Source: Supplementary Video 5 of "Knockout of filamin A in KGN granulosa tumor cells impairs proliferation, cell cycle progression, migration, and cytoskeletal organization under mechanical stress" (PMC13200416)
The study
The authors use CRISPR/Cas9 to delete filamin A (FLNA), an actin-crosslinking protein, in KGN cells, a human ovarian granulosa cell tumor line, and compare knockout clones with wildtype cells in shape, growth, movement and response to flow.

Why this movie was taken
It belongs to the random motility experiments, in which cells are seeded sparsely in a 35 mm dish with no insert and no scratch, in medium with 10% serum, at 37 °C and 5% CO2. From file order this is most likely knockout clone KO 32; the frames carry no genotype label, so another clone or wildtype cannot be fully excluded. Single panel, greyscale transmitted light (phase-contrast appearance), no fluorescent marker. One frame every 20 min for about 48 h (144 frames); the printed clock (h:min) runs from 00:00 to 47:40. Scale bar 100 µm.

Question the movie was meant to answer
How do individual cells without filamin A move and what shapes do they take when free to wander, for comparison with wildtype cells filmed the same way?

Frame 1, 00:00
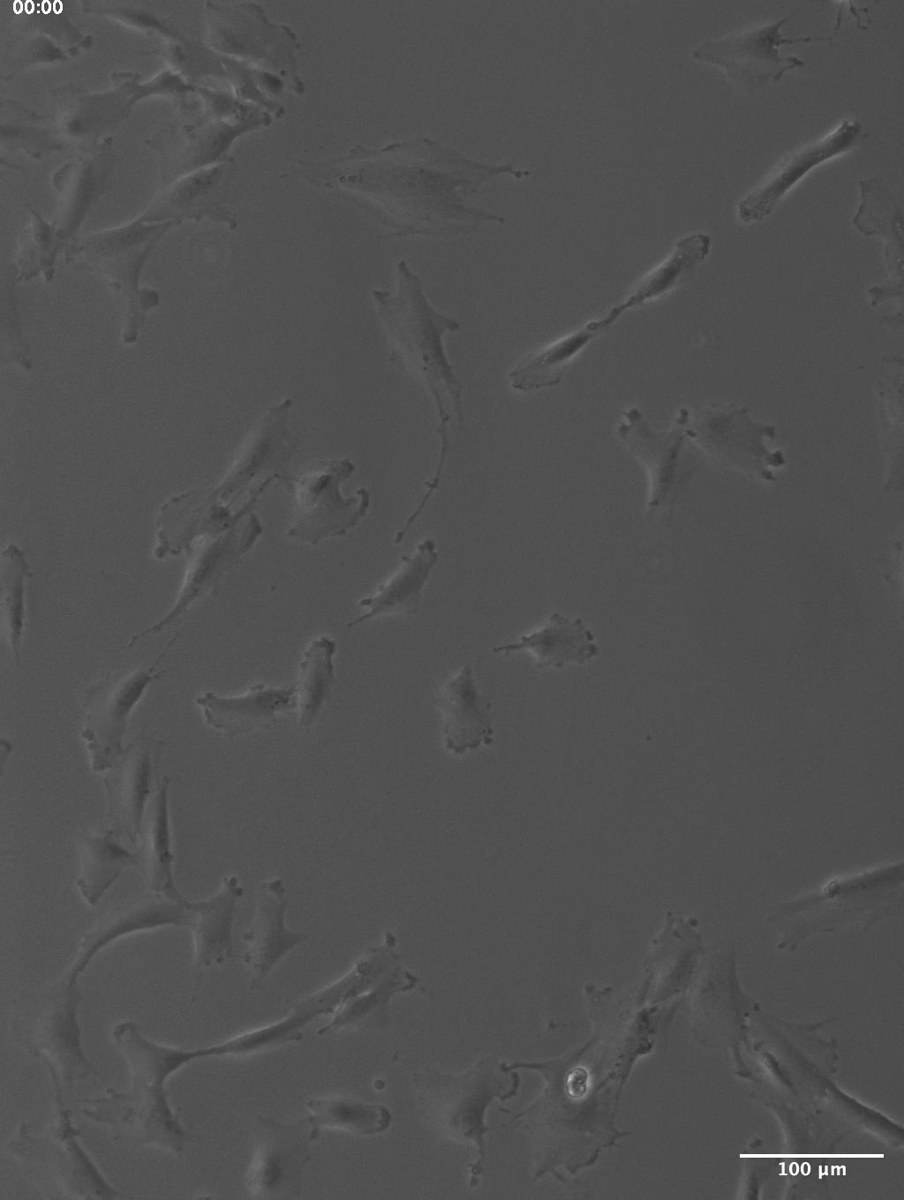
These are KGN granulosa tumor cells, probably lacking filamin A, crawling as individuals on a flat dish. A crawling cell pushes its front out by actin polymerization, grips the substrate through integrin adhesions, and uses myosin contraction to bring its body forward and free its rear. Filamin A normally crosslinks actin into a springy network and ties it to integrins and the membrane. In filamin-deficient melanoma cells, the weakened cortex blebs and migration suffers. The movie tests how far KGN cells can still polarize, move and retract without it.

The cells are already attached and spread, and many are polarized. They range from compact cells with a broad, scalloped edge to spindles and large flat cells. One near the center of the upper field draws out into a thin tail, making it nearly 200 µm long, which suggests rear adhesions that release slowly. Small dark knobs stud many margins and are probably ruffles or blunt protrusions; a single frame cannot separate these from blebs. Cells gather loosely at the upper left and along the lower edge, and some touch end to end, leaving open substrate to explore. One bright vesicular body on a lower cell could be a vacuole or a dying neighbor's remains. Speed, persistence and any difference from wildtype cannot yet be judged.

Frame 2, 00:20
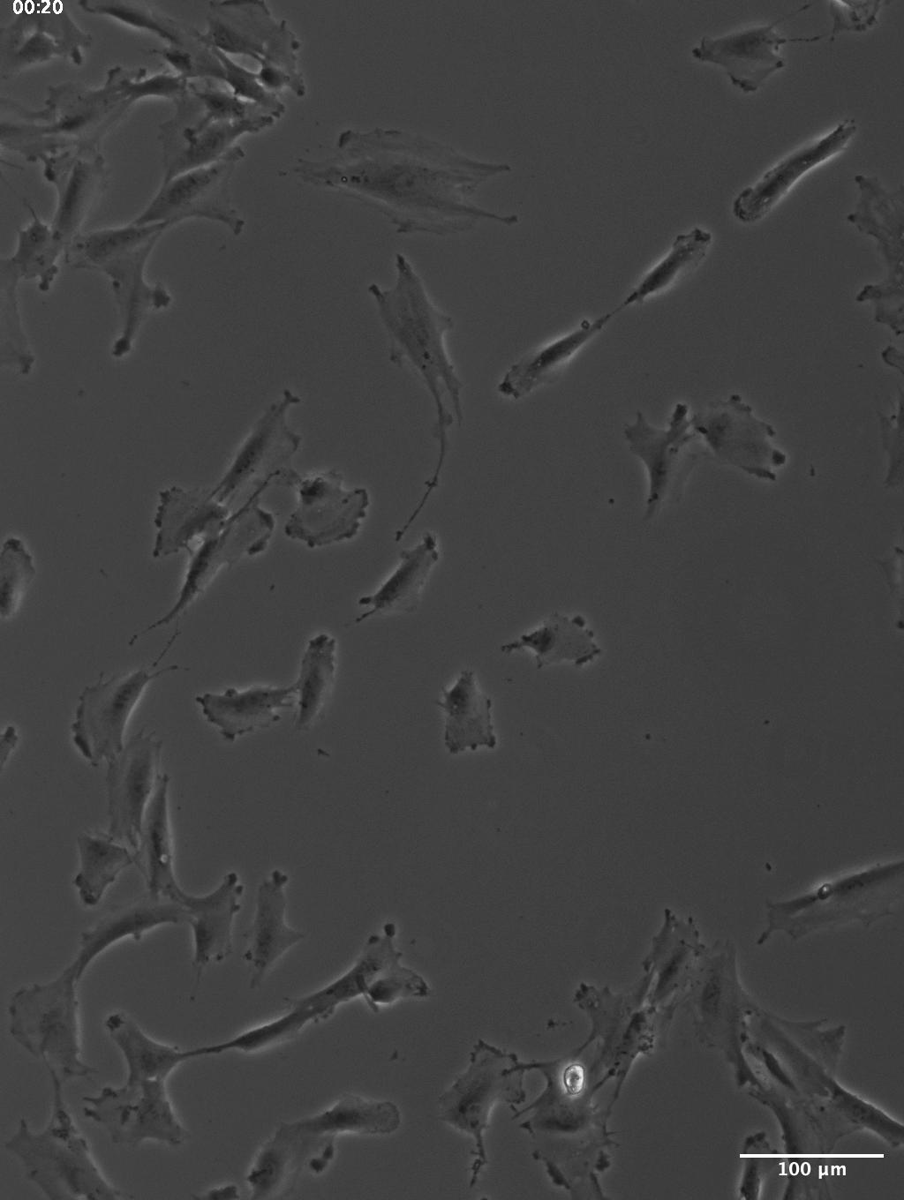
Over these 20 minutes the cells mostly remodel their edges and bodies move little, as expected for slow mesenchymal crawling, where protrusion and adhesion turnover outpace whole-cell displacement. The scalloped cell left of center fills the notch in its margin, probably by actin-driven lamellipodial spreading. At the left border, a spindle pulls in its lower tail by roughly 30 µm, so rear release and contraction still work in at least this cell. By contrast, the long-tailed cell keeps its tail tip in place while its front edges slightly forward, consistent with a persistent rear adhesion. At the end of the long lower chain, one cell draws into a more compact shape against its neighbor.

The dark knobs look sharper mainly because focus improved. Many stay at the same cell corners; single blebs usually last a minute or two, so this favors ruffling or repeated protrusion at preferred sites, though 20-minute sampling cannot decide. The bright vesicular body persists.

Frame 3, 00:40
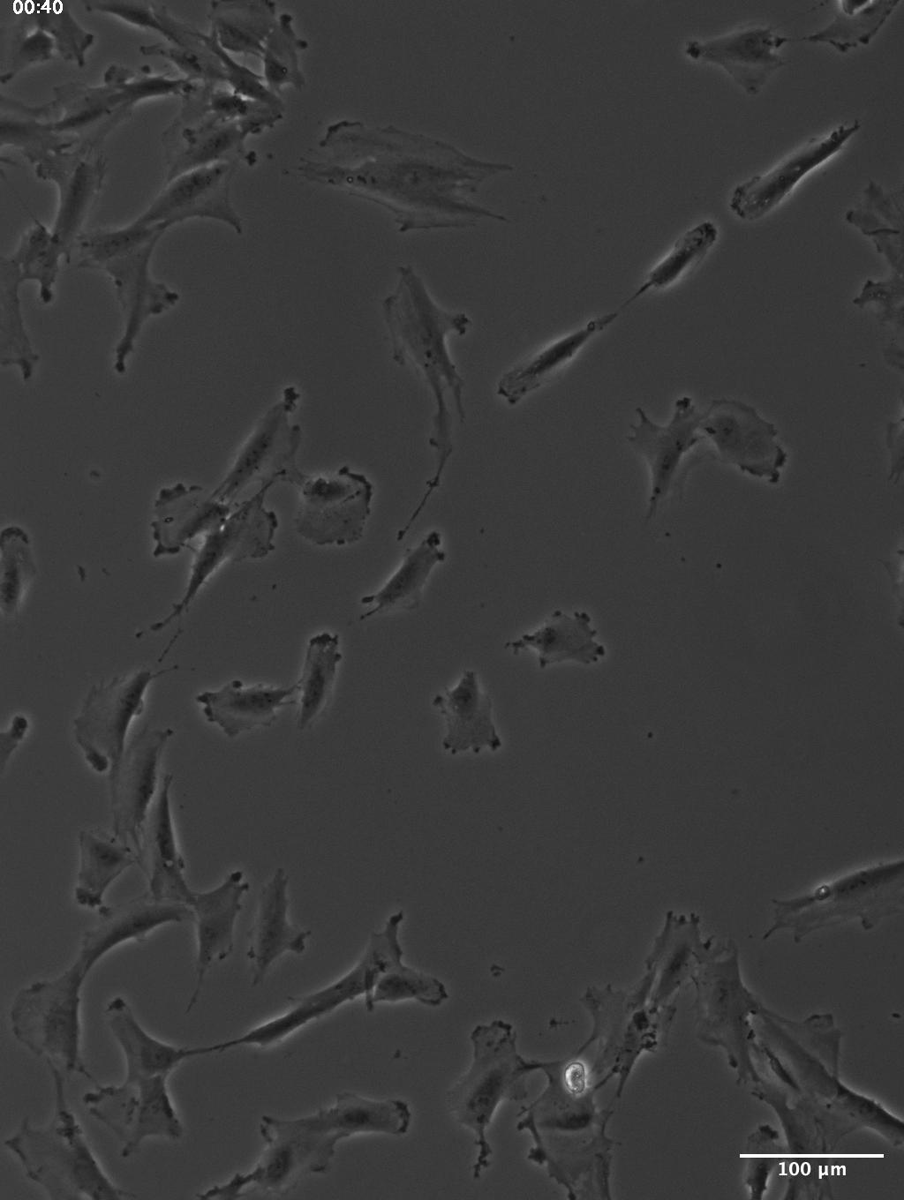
These cells are redirecting protrusion from one side to another more than they are travelling. In the long-tailed cell, the left front corner withdraws and a new dark-tipped lobe extends from the right flank. Its leading tip also slips back by roughly 10 µm while the tail stays anchored, so the slight advance in the last note did not last. Similarly, the small spindle above the lower chain loses the dark knob at its upper end and builds one on its right side, where there had been only a thin spike. Local actin assembly probably shifts between competing fronts, as Rac-driven protrusion does in other crawling cells.

That turnover shows the knobs mark active, movable sites and are not fixed structures; ruffles still fit best, but clustered blebs remain possible. The compact cell at the chain's end spreads outward again by about 15 µm, so its contraction was brief. The two end-to-end spindles remain tethered. Whether filamin loss makes fronts this unstable needs the wildtype comparison.

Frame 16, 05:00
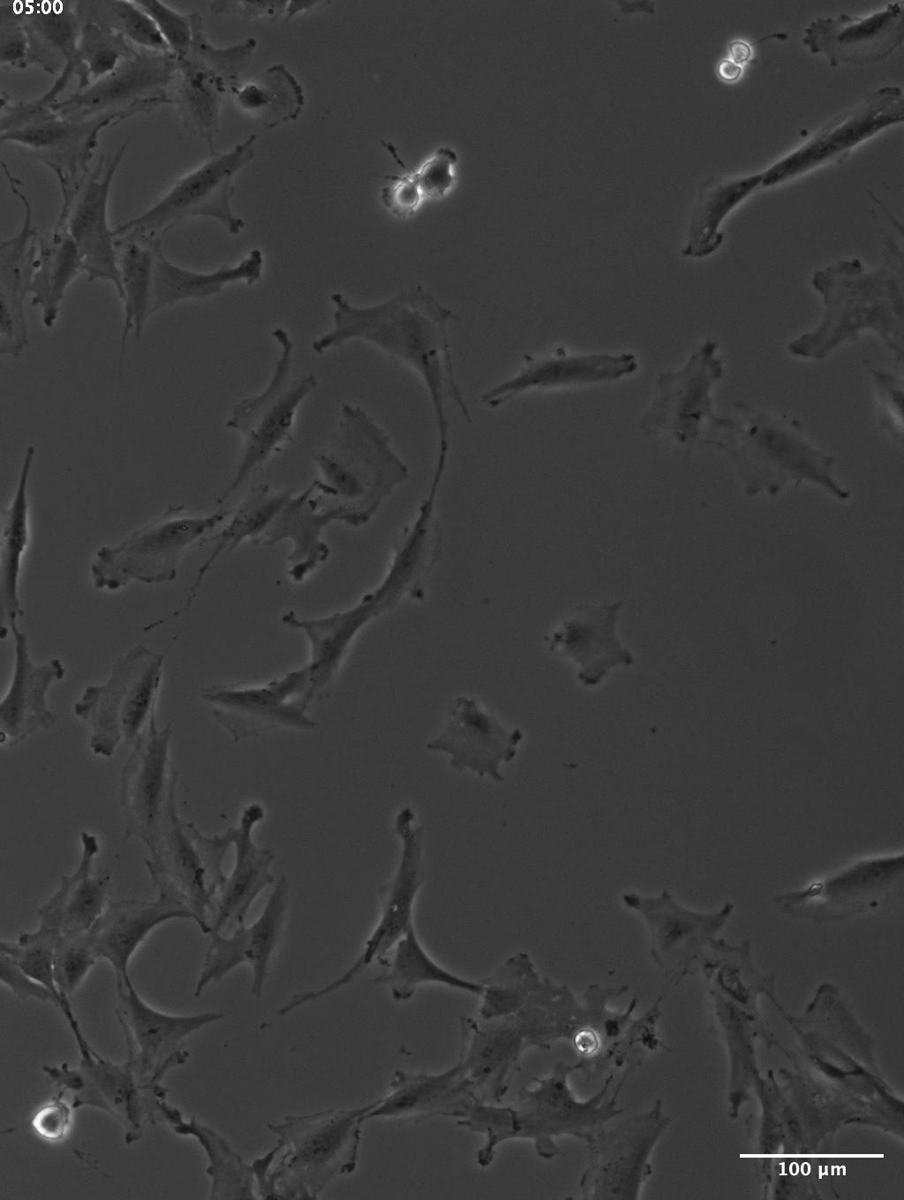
The cells are now dividing as well as crawling. At lower left, a flat cell contracts at 03:00, is a sphere held by threads at 03:20, two-lobed at 03:40 and flattened by 04:00. The large flat cell at the top stays spread until 03:40, rounds up by 04:20 and is two attached lobes at 05:00, with stalks still gripping the dish. In other cells, mitotic rounding relies on adhesion loss and a stiffened actomyosin cortex, and cleavage on a contractile ring; if this is the knockout, neither strictly needs filamin A. The lobes' uneven edges may be blebs. A cell at upper right rounds into a small bright pair, probably also dividing, while another round cell at lower left could be mitotic or dying.

The long-tailed cell stays anchored at its rear: between 01:20 and 02:00 its tail tip slips by only about 7 µm, and the spindle below meets it by pushing a knobbed front upward. Meanwhile a broad lamella spreads sideways at the long-tailed cell's own front. The tethered spindles part by 02:00; one joins its upper neighbor, the other turns and crawls away. Some contacts are thus transient, while rear adhesions can persist for hours.

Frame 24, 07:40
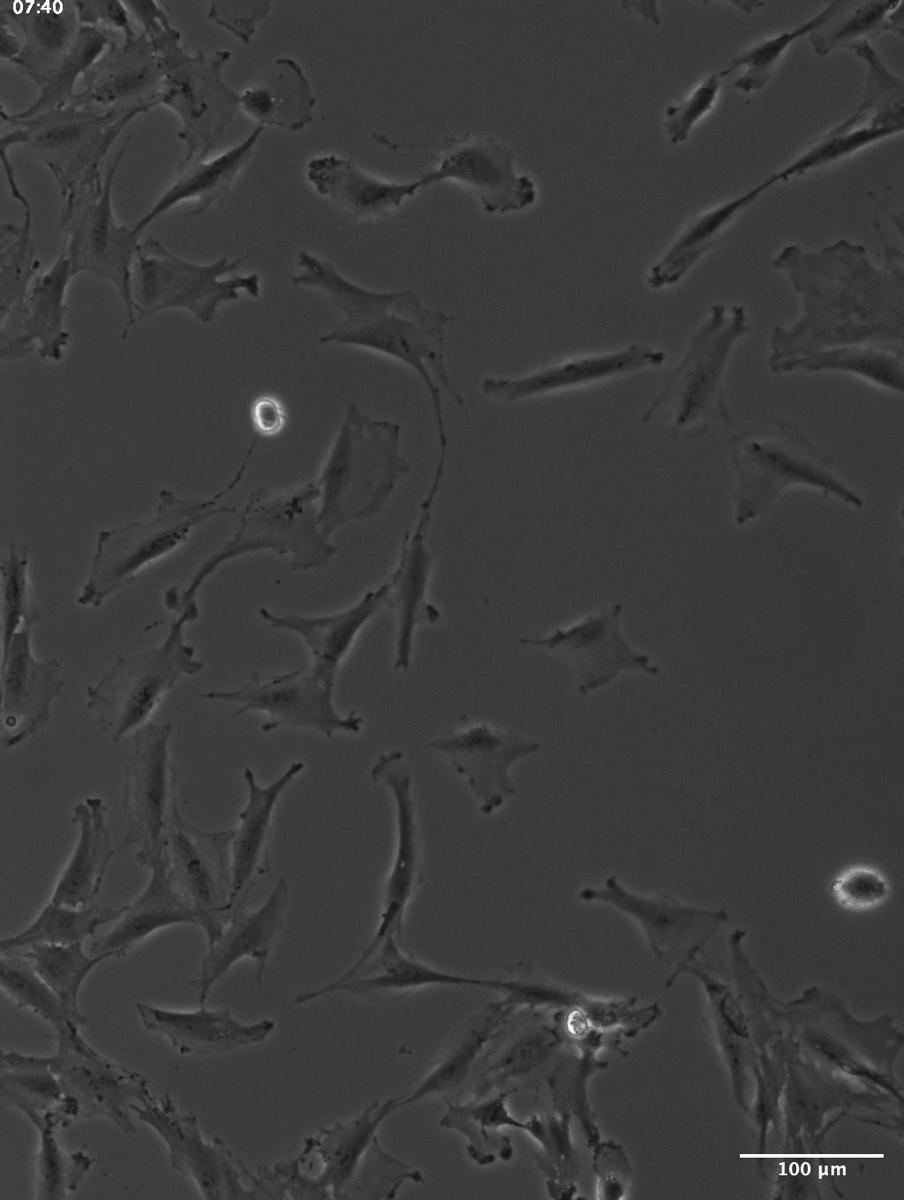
The cells are dividing steadily, and their daughters go back to crawling quickly. The top pair flattens by 05:20 and is spread by 06:00; by 07:40 each daughter has a ruffled front pointing away from its sister, with a thin bridge still joining them. That bridge is probably awaiting abscission, which commonly takes an hour or more, so opposed crawling may help pull it apart. The upper-right pair also respreads as two cells, confirming division. The round cell at lower left was mitotic, not dying: it is lobed at 05:20 and flattening by 06:00.

At the lower edge, a cell beneath the vesicular body rounds on fine threads at 06:00, is two-lobed at 06:20 and reaches outward as two daughters by 07:00, while a neighbor is a sphere at 06:40. Two more cells now round up. The large spindle at lower right goes from spread at 07:20 to round at 07:40, while the left-center cell, round by 07:20, keeps a long thread to its old footprint. Both are probably entering mitosis, though detachment before death is possible.

Between divisions, the isolated cells near the center reshape their corners but shift little, and the long-tailed cell remains tethered to its neighbor.

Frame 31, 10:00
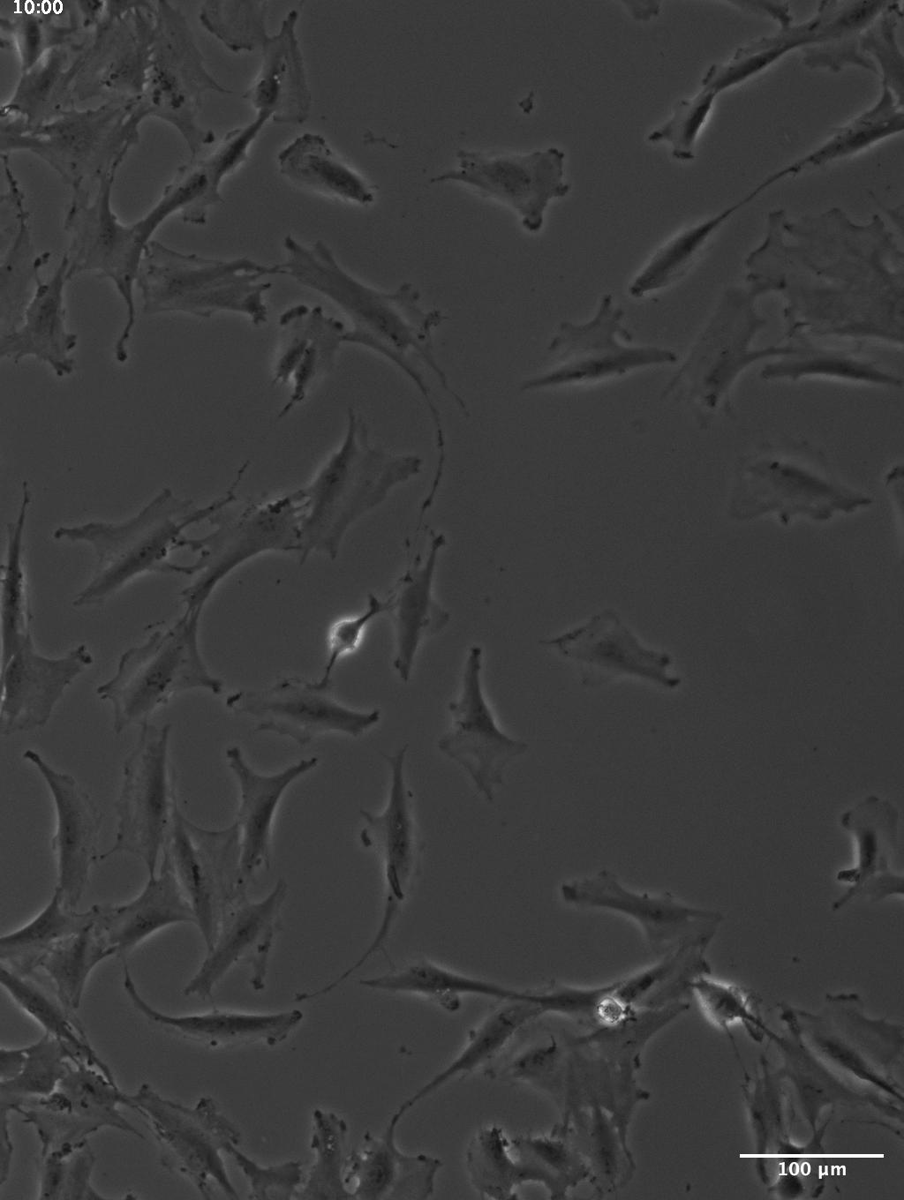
The divisions run to completion here, ruling out detachment before death for both rounded cells. The left-center cell is lobed by 08:00 and respreads as two small daughters; the lower-right cell becomes a knobbly doublet at 08:20 and is flattening by 08:40, its rough surface perhaps blebbing. A spindle beside the upper-left cluster also rounds at 08:00 and elongates again by 08:40, probably another quick division. The top sisters lose their bridge between 08:40 and 09:20, about four hours after cleavage, probably by abscission aided by traction from their opposed fronts. Cytokinesis therefore works in these cells.

At 10:00 the forked cell left of center has contracted into a bright body held by thin threads, and a lower-right neighbor is brightening; both may be entering mitosis.

Crawling cells keep switching fronts: the small central cell extends a slender process roughly 50 µm upward, while the horizontal spindle fans a lobe from its flank. The vertical spindle separates from the lower chain by 09:20, another transient contact.

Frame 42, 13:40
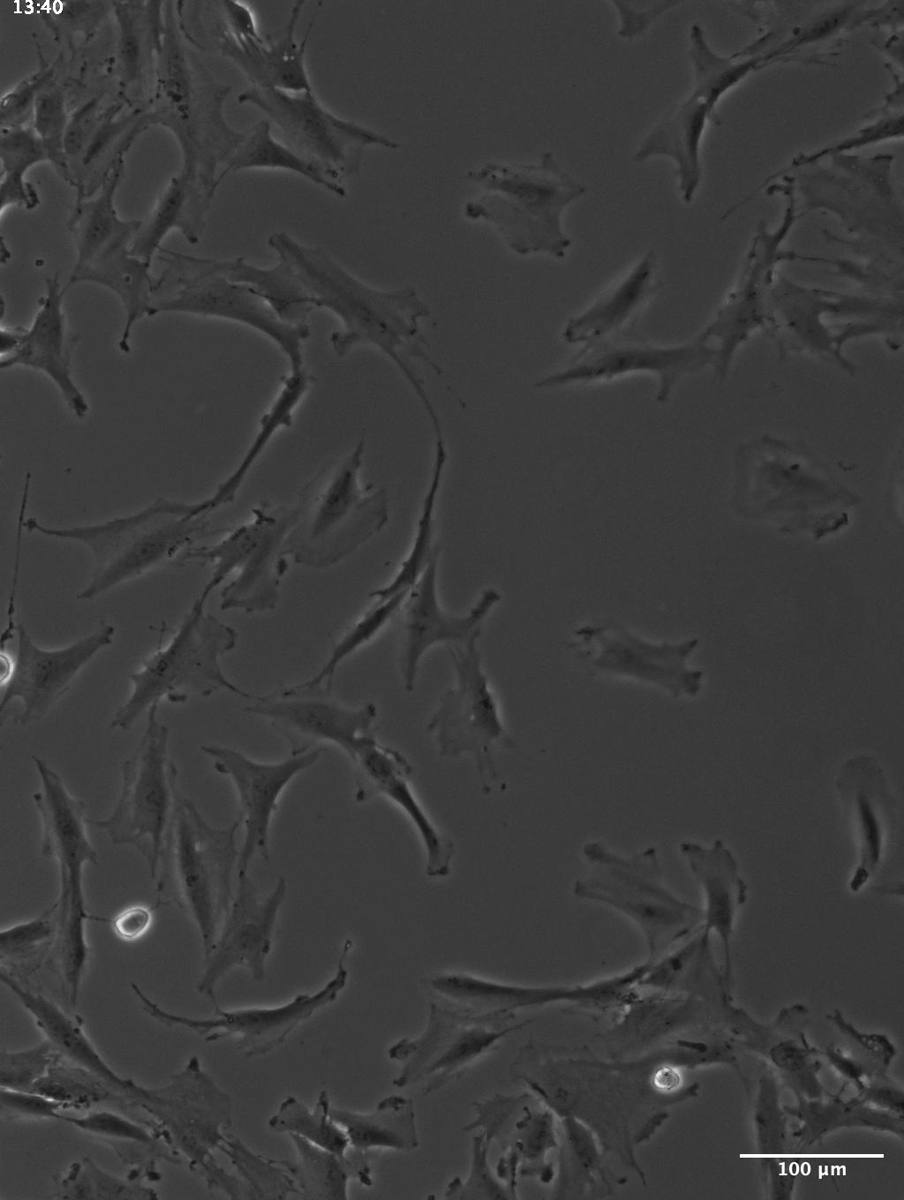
The cells keep cycling through division, and mitotic cells retain thin links to their old footprint. The spindle with the long lower tail is round by 11:20, anchored by one long thread, probably a retraction fiber; it is two-lobed by 12:00, elongating by 12:20 and a spread pair touching its upper neighbor by 13:00. Its thread breaks from the body, leaving a beaded stretch at the tip of the curved cell below, whose process then follows that path. The forked cell re-elongates by 10:40, probably as two daughters. Its lower-right counterpart divides too: it is two bright lobes at 10:20, stretches by 10:40, and a knobbed daughter then extends upward. Another cell divides at the lower edge, a lower-left cell goes from round at 11:40 to lobed at 12:00, and round cells at the left border and lower left probably enter mitosis at the end.

The small cell below the upper-left cluster stretches by 12:00 into a roughly 100 µm bridge to the cell below, whereas isolated cells still mainly reshape. The vesicular body moves about 60 µm after 12:20 while nearby cells stay put, favoring loose dying-cell remains over a vacuole.

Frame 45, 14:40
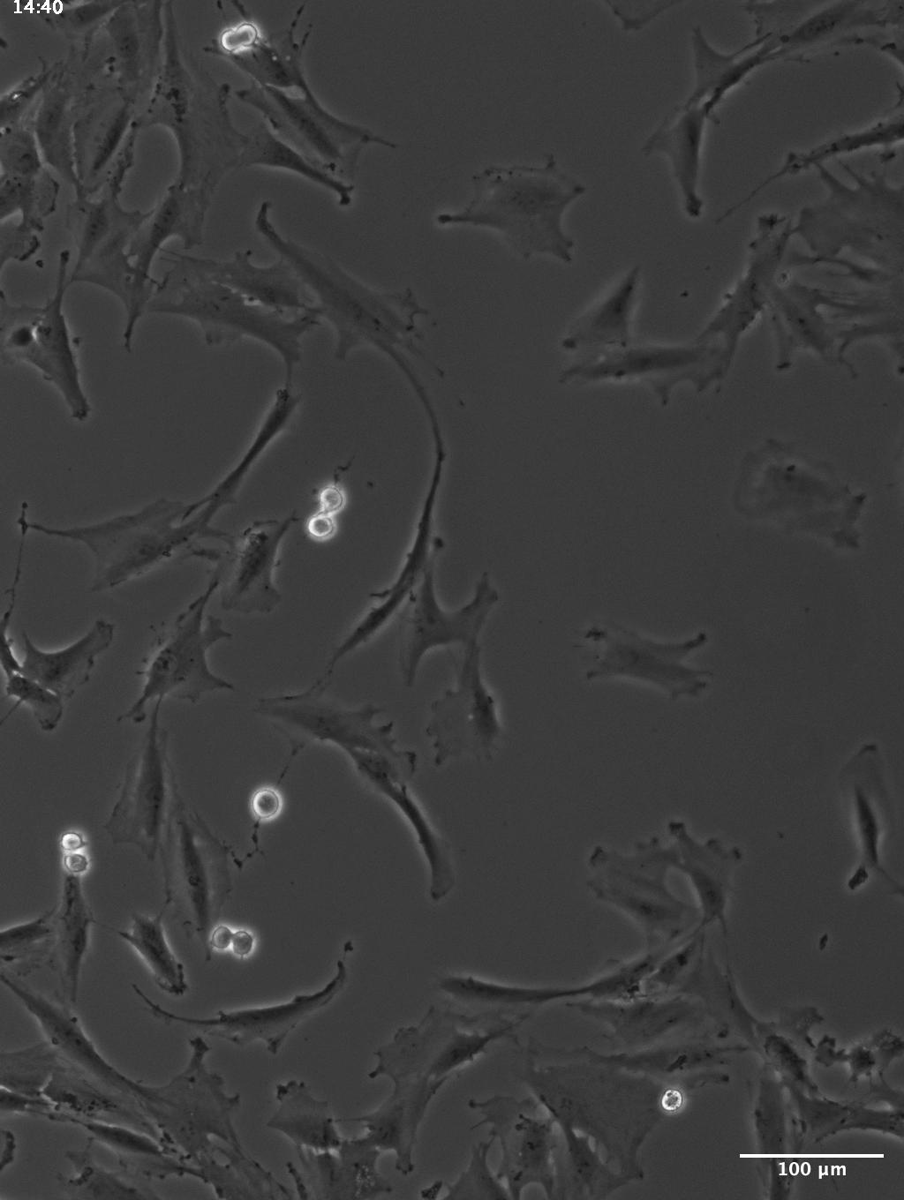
Divisions come in a burst here: four cells go from spread or elongated at 14:00 to two-lobed by 14:40. They are the broad cell beside the left-center group, the upper end of the left spindle, a flat cell near the lower left, and one in the top cluster. Rounding and cleavage thus fit within about 40 minutes, so if this is the knockout, mitotic cortical contraction and furrowing do not depend on filamin A. The clustering could be chance or partly synchronized cycles.

The three-cornered cell shows how adhesion is lost: at 14:20 its body rounds between two thick stalks, and by 14:40 these thin to beaded threads. They are probably retraction fibers, which in other cells preserve adhesion sites and guide respreading.

The earlier round cells finish. The left-border cell is two-lobed at 14:00 and spread by 14:40. The lower-left one turns knobbly, perhaps blebbing, then flattens, its daughters too close to count.

Isolated cells hardly travel, though the uppermost extends a process roughly 20 µm.

